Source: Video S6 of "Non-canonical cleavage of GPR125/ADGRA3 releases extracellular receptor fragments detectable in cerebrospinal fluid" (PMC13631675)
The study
Adhesion GPCRs are often cut into an N-terminal and a C-terminal fragment that can stay attached non-covalently. The authors ask whether and how human GPR125 is processed, and where its parts are located.

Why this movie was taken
To follow both parts of the receptor in living, unpermeabilised cells. HEK293T cells were transiently transfected with human GPR125 carrying an extracellular N-terminal FLAG tag and an α-bungarotoxin binding site in extracellular loop 2 (membrane-spanning part). They were labelled on ice, so receptor at the cell surface is stained: α-bungarotoxin-Alexa 488 (probably cyan here), anti-FLAG plus Alexa 568 secondary (probably red), Hoechst for nuclei (blue). White should mean overlap. Spinning-disk confocal, 63x, single merged panel. Imaging began at room temperature, then the chamber was heated to 37°C. Titled "lower acquisition speed"; frame interval not given, no clock. The related figure spans 0-39 min; this movie's duration is not stated. Scale bar unlabelled, probably 10 µm.

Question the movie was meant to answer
Where are the two labels, and how do their positions relative to the cell and to each other compare over time?

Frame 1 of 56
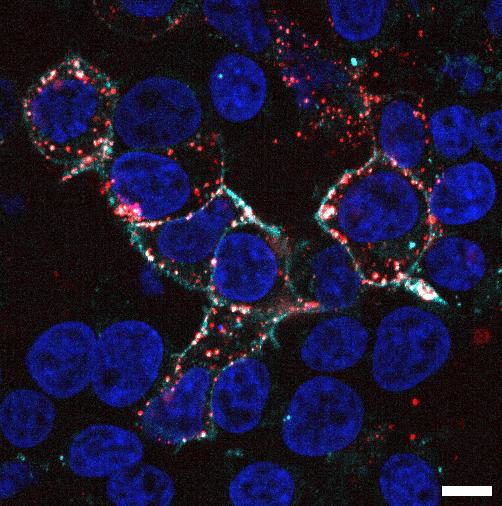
GPR125 is an adhesion GPCR, with a long extracellular N-terminal region followed by a seven-helix membrane domain. In other work the receptor internalises constitutively through clathrin, and cleavage at its unusual GPS site is suggested but unproven [PMC12059339]. Here anti-FLAG reports the N-terminal part and bungarotoxin the membrane-spanning part, both tagged from outside. Cooling holds back endocytosis, so warming should show whether the parts stay at the surface, enter cells together, or diverge.

Only some HEK293T cells express the receptor, as expected from transient transfection. In these cells bungarotoxin traces a fairly continuous plasma membrane, strong at some contacts and tapered protrusions. FLAG is more punctate: many spots overlap bungarotoxin at the edge, while others are FLAG-dominant and appear to lie inside, including a large cluster beside one oval nucleus. The mismatch runs both ways, because a bright spot below the nucleus of the rounded cell with the tapered protrusion carries bungarotoxin almost alone.

The inner spots are probably endosomes formed before or as imaging began, though membrane folds could look similar. The bivalent antibody pair may also cluster FLAG-tagged receptor, and unequal labelling could mimic separation, so this mismatch alone does not prove that the fragments have dissociated.

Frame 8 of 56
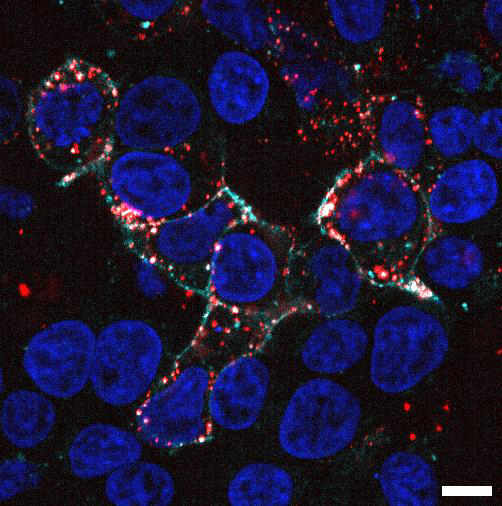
The expressing cells appear to be moving labelled receptor from the plasma membrane into endosomes. The clearest case is the rounded cell with the tapered protrusion: FLAG beads sit on its lower edge until about frame 4, then leave it and gather just inside as a few larger, brighter spots, probably endosomes fusing or clustering. FLAG along that edge falls by nearly half from frame 4 to frame 8, while bungarotoxin falls by about a fifth and still draws a continuous line. The membrane-spanning part is therefore removed from this stretch less completely than the FLAG-tagged part. At one contact between expressing cells, a nearly continuous double-labelled line has broken into beads, consistent with receptor gathering into patches before uptake.

Some inner spots carry both labels, suggesting that at least part of the receptor enters with both parts together, while others are FLAG-dominant. Antibody crosslinking could be driving the clustering, and small focus shifts could contribute. FLAG-only particles drifting outside cells are probably antibody aggregates, another reason not to read every FLAG-only spot as released N-terminal fragment.

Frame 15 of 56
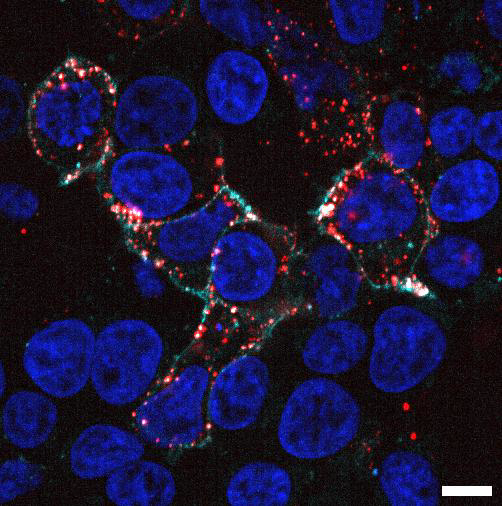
The expressing cells keep moving labelled receptor inside, and the two labels keep different patterns. Along the upper broad edge of the rounded cell with the tapered protrusion, bungarotoxin still outlines the membrane and its fine projections, while FLAG-rich spots form a more distinct row just inside it. Its lower edge remains an almost bungarotoxin-only line. Much of the membrane-spanning part thus stays at the surface as FLAG-tagged material collects in probable endosomes.

The large spots near the base of the protrusion do not last: they stretch into streaks, then leave, and smaller spots remain. They probably travelled along microtubules or out of the focal plane. In the neighbouring cell above, the FLAG spots rearrange, but their number and size hardly change, so net fusion is not shown there. The dense FLAG-rich cluster beside the oval nucleus in the central group also stays in place.

Double-labelled spots persist at edges and contacts, so some receptor parts still travel or cluster together. Selective uptake of separated N-terminal fragment would fit the FLAG-dominant spots, but so would antibody crosslinking or weaker bungarotoxin labelling.

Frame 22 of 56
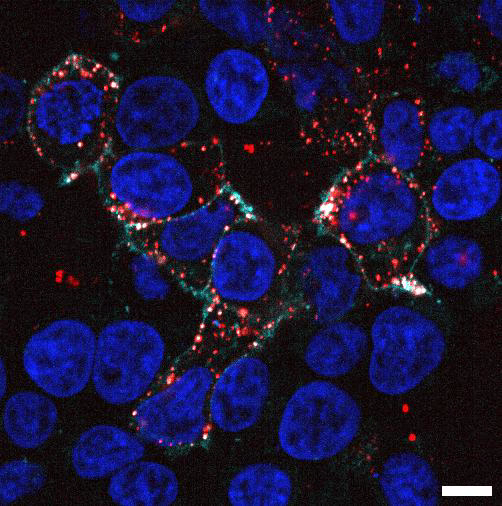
The oval-nucleus cell is beginning to disperse the dense FLAG-rich cluster that had sat beside its nucleus since the start. The cluster is intact until about frame 17, then loses roughly a third of its bright area by frame 21 as separate spots replace it. Its probable endosomes may be spreading, or the cluster may be leaving the focal plane. In the elongated cell below the central group, the opposite happens: scattered inner spots draw together into a brighter FLAG-rich group with little change in number. Bungarotoxin-dominant spots lie among them, so the mismatch seen from the start still runs in both directions. That fits separate sorting of fragments, but also unequal labelling, or vesicles moving between channel exposures.

Bungarotoxin still marks edges, contacts and the tapered protrusion, where bright double-labelled patches persist.

FLAG-only bodies over two nuclei, one in the rounded cell with the protrusion and one in a cell without a receptor outline, are growing brighter without bungarotoxin. A neighbouring nucleus that was barely in section at first is now clear, so the optical section is slowly shifting relative to the cells and may reveal such bodies. Clumps that jump between cells still look like drifting antibody aggregates.

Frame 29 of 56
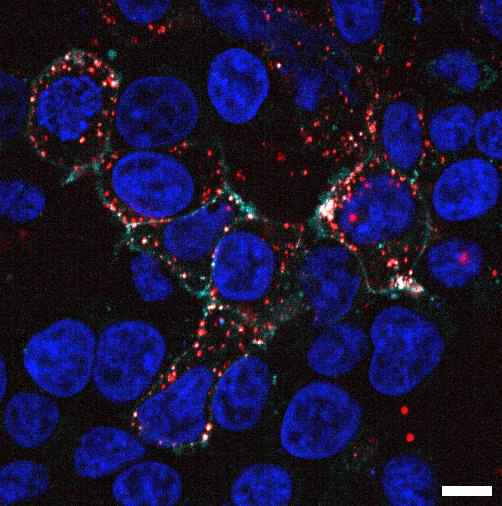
The oval-nucleus cell finishes dispersing its dense FLAG-rich cluster, leaving separate spots along the membrane beside the nucleus. Bungarotoxin still draws the nearby contact. Spread of endosomes would explain this, as would loss of the cluster from the shifting optical section. Along the lower flank of the rounded cell with the tapered protrusion, the few FLAG beads that had come back are lost again, so this edge is once more nearly bungarotoxin-only, while FLAG-rich spots persist inside. That fits selective removal of N-terminal fragment or of antibody-clustered receptor.

The tail of the separate rounded cell loses its double-labelled patch but keeps weaker bungarotoxin. The tapered protrusion also dims in both labels, so both parts can fade together. In the small-nucleus cell of the central group, a few inner spots become clearly double-labelled, supporting some joint uptake.

The group in the elongated cell loosens into separate spots. Bungarotoxin along that cell's upper arm is more diffuse, probably membrane cut obliquely. The FLAG-only bodies over two nuclei brighten further without bungarotoxin, unlike the fading edge spots, so bleaching alone does not set what is seen; a focus shift contributes.

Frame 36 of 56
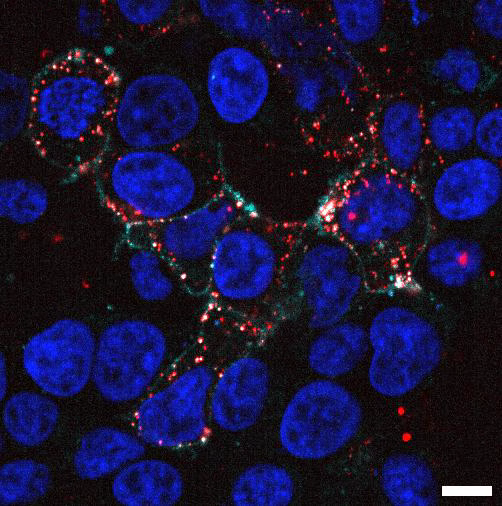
The expressing cells are redistributing internalised receptor, and some regions now hold fewer visible FLAG-rich endosomes. In the elongated cell, spots thin out across the neck and remain mainly along its edges. In the oval-nucleus cell above the central group, spots on one side of the nucleus dwindle, while FLAG signal persists in a blurred pool beneath it. Endosomes are probably fusing, moving or leaving the focal plane; degradation or bleaching could also contribute.

In the adjoining small-nucleus cell, spots within a membrane-bounded pocket shift along its side, then largely vacate it, leaving a bungarotoxin outline. Several double-labelled spots survive nearby, so co-residence also continues. The rounded cell's bright upper patch loosens into grains, but its double-labelled area hardly changes, which points to rearrangement more than uptake. The tapered protrusion keeps dimming in both labels.

Double label appears at the base of the separate rounded cell's tail, while the tail's tip stays FLAG-poor and bungarotoxin there fades. Both parts therefore persist near the cell body even as the tail is lost from view. Large FLAG-only clumps briefly cross cell-free space, consistent with aggregates.

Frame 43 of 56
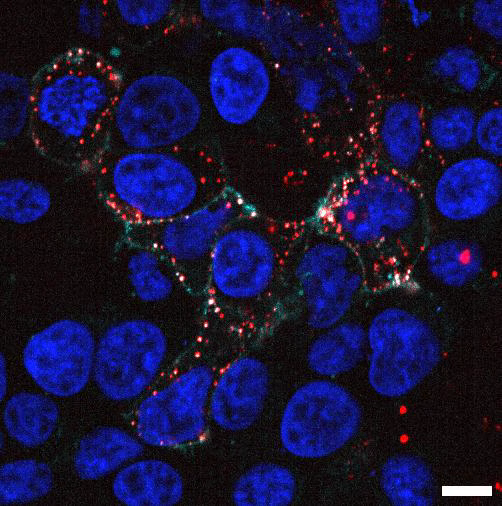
The expressing cells keep cycling FLAG-rich endosomes through the cytoplasm, while the membrane processes that held both receptor parts fade. The separate rounded cell's tail, still outlined by bungarotoxin at the start of the interval, shrinks to its base and is gone by frame 43. The tapered protrusion of the other rounded cell loses about a third of its double-labelled area and becomes blurred. Retraction would explain this, and rounding for division could cause it in the cell with clumped chromatin. However, both processes fade in the same direction, so a shift of the optical section is at least as likely.

In the oval-nucleus cell, the pool beneath the nucleus resolves into separate spots, and several FLAG-dominant spots reappear on its far side, late in the interval. The earlier dwindling there was therefore probably movement or loss of focus, and degradation or bleaching is not needed to explain it.

The rounded cell's upper patch loses a little of its double-labelled area. Bungarotoxin still outlines cells and contacts, though more faintly. Large FLAG-only clumps twice appear beside the central group's membrane pocket and vanish by the next view, consistent with drifting antibody aggregates.

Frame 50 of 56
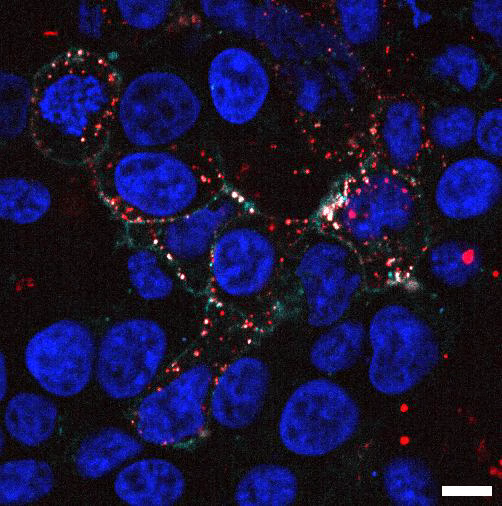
The expressing cells show both receptor parts in brighter shared assemblies at several membrane sites, so the two labels are not simply separating further. At the contact beside the small-nucleus cell's pocket, isolated spots give way over several views to a short row of bright double-labelled beads, and the contact beside the round nucleus also becomes more beaded. In the rounded cell's upper patch the double-labelled area grows by about a quarter, yet total FLAG falls while bungarotoxin rises slightly. This is therefore a change of overlap or focus, not simply receptor arriving in both labels. Lateral clustering, recycling endosomes or membrane moving into section could each produce these sites; antibody crosslinking probably favours clustering. Across the cells, the share of FLAG spots with bungarotoxin does not rise, so this gathering is local.

Elsewhere, FLAG along the outer edge of the separate rounded cell falls by about a third while bungarotoxin there barely changes, and FLAG-rich spots persist inside. This cell's clumped chromatin suggests early mitosis, so its trafficking may not be typical. The oval-nucleus cell's lower FLAG pool also thins, through dispersal or focus.

Overall, the membrane-spanning part still outlines cells, FLAG remains enriched in inner spots, and overlap persists at contacts.

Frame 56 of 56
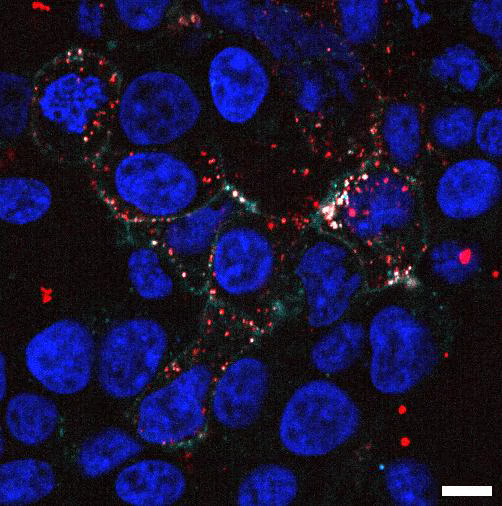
The expressing cells end the movie still moving receptor among surface patches and probable endosomes, with neither part cleared from the surface. The rounded cell's upper patch shifts into a core and chain of beads, but its double-labelled area is almost unchanged, so this pool is being rearranged, not removed. Beside the small-nucleus cell's pocket, the double-labelled row holds for most of the interval and then weakens, mainly at its middle bead. The contact beside the round nucleus also loses some overlap. The earlier gathering at these sites was therefore at least partly temporary. Uptake, lateral dispersal or a late focus change could explain this, particularly as bungarotoxin also looks fainter on several membranes.

FLAG-dominant spots shuffle within the neighbouring cells without a net shift inward. The chromatin of the separate rounded cell stays clumped and does not visibly progress in this interval, so a mitotic stage remains only probable.

Overall, the N-terminal label favours inner spots, the membrane-spanning label favours the cell outline, and both overlap at contacts and the upper patch; the tapered protrusion keeps only a dim, blurred remnant of both. That fits fragments that partly separate and partly stay together, but antibody crosslinking and unequal labelling prevent co-localisation alone from proving dissociation.

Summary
GPR125-expressing HEK293T cells carry the N-terminal part (FLAG) and the membrane-spanning part (bungarotoxin) at the surface, and redistribute them unequally. No clock is shown, so times are frame numbers.

At frame 1, bungarotoxin outlines expressing cells, while FLAG is punctate at the edge and in apparent inner spots; at least one inner spot is nearly bungarotoxin-only. The clearest inward step is early. Between frames 4 and 8, FLAG beads leave the lower edge of the rounded cell with the tapered protrusion and gather inside, while bungarotoxin stays on that edge. A contact also breaks into beads. This is consistent with clustering and endocytosis. Between frames 17 and 25, the oval-nucleus cell disperses a dense FLAG-rich cluster.

From frames 36–56, inner spots shuffle and surface patches form and loosen, so local traffic dominates over a steady inward wave. Both labels dim throughout. Bleaching, label loss and uptake may contribute, but the optical section also shifts: some nuclei enter it, the rounded cell's nuclear section shrinks by about 40%, and a tail leaves it. Slow changes in any one place are therefore weak evidence of trafficking. Warming probably permitted uptake, but its onset is not marked.

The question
The movie answers this partly. Bungarotoxin mainly follows the plasma membrane, FLAG favours spots at or inside it, and they overlap at edges, contacts, patches and some inner spots. The mismatch is present at frame 1; frames 8, 15 and 29 show it best, with FLAG-rich inner spots beside a bungarotoxin outline. Overlap then barely changes: about 59% of FLAG spots coincide with a bungarotoxin spot at frame 1 and 53% at frame 56, against 10–18% expected from displaced positions. FLAG also shows no net loss from the brightest bungarotoxin structures across the field. Separation is therefore incomplete and does not increase steadily.

This fits fragments that partly dissociate and partly stay together. It does not prove cleavage or dissociation. In other work, crosslinking surface receptors by itself triggers uptake and lysosomal targeting [PMC4700114], so the antibody pair could act here, and unequal label brightness, sequential exposures and focus drift could add to the mismatch. FLAG-only aggregates show no bungarotoxin signal, so bleed-through does not explain the overlap. Endosome identity is inferred.

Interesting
1. FLAG-only bodies over two nuclei, in a cell without a receptor outline and in the rounded cell with the protrusion, are faint at frame 1 and bright by frames 25–37, while most FLAG signal fades. They could be antibody aggregates settling on or taken up by cells, or bodies coming into focus; transferred N-terminal fragment is less likely. Confidence is high that they brighten, low on cause. Test with z-stacks, secondary-only controls and directly labelled Fab.

2. Two double-labelled pools in the rounded cell behave differently. The upper patch keeps its double-labelled area through frame 56, while the tapered protrusion loses about three quarters of its signal in both labels together. The patch may be an adhesion-linked or slowly internalising pool, or folded membrane; the protrusion may retract or leave focus. Confidence is high in the contrast, low on cause. Test with a membrane dye, an adhesion marker, z-stacks and FRAP.

3. The separate rounded cell's chromatin clumps become visible across the whole nucleus, its nuclear section shrinks by about a fifth, its tail disappears by frame 43, and FLAG spots remain on one side of the chromatin. It may be entering mitosis with altered trafficking, be stressed by light or Hoechst, or be cut at a different height. Confidence is low. Test with phospho-histone H3, tubulin and Rab markers, z-stacks and reduced illumination.

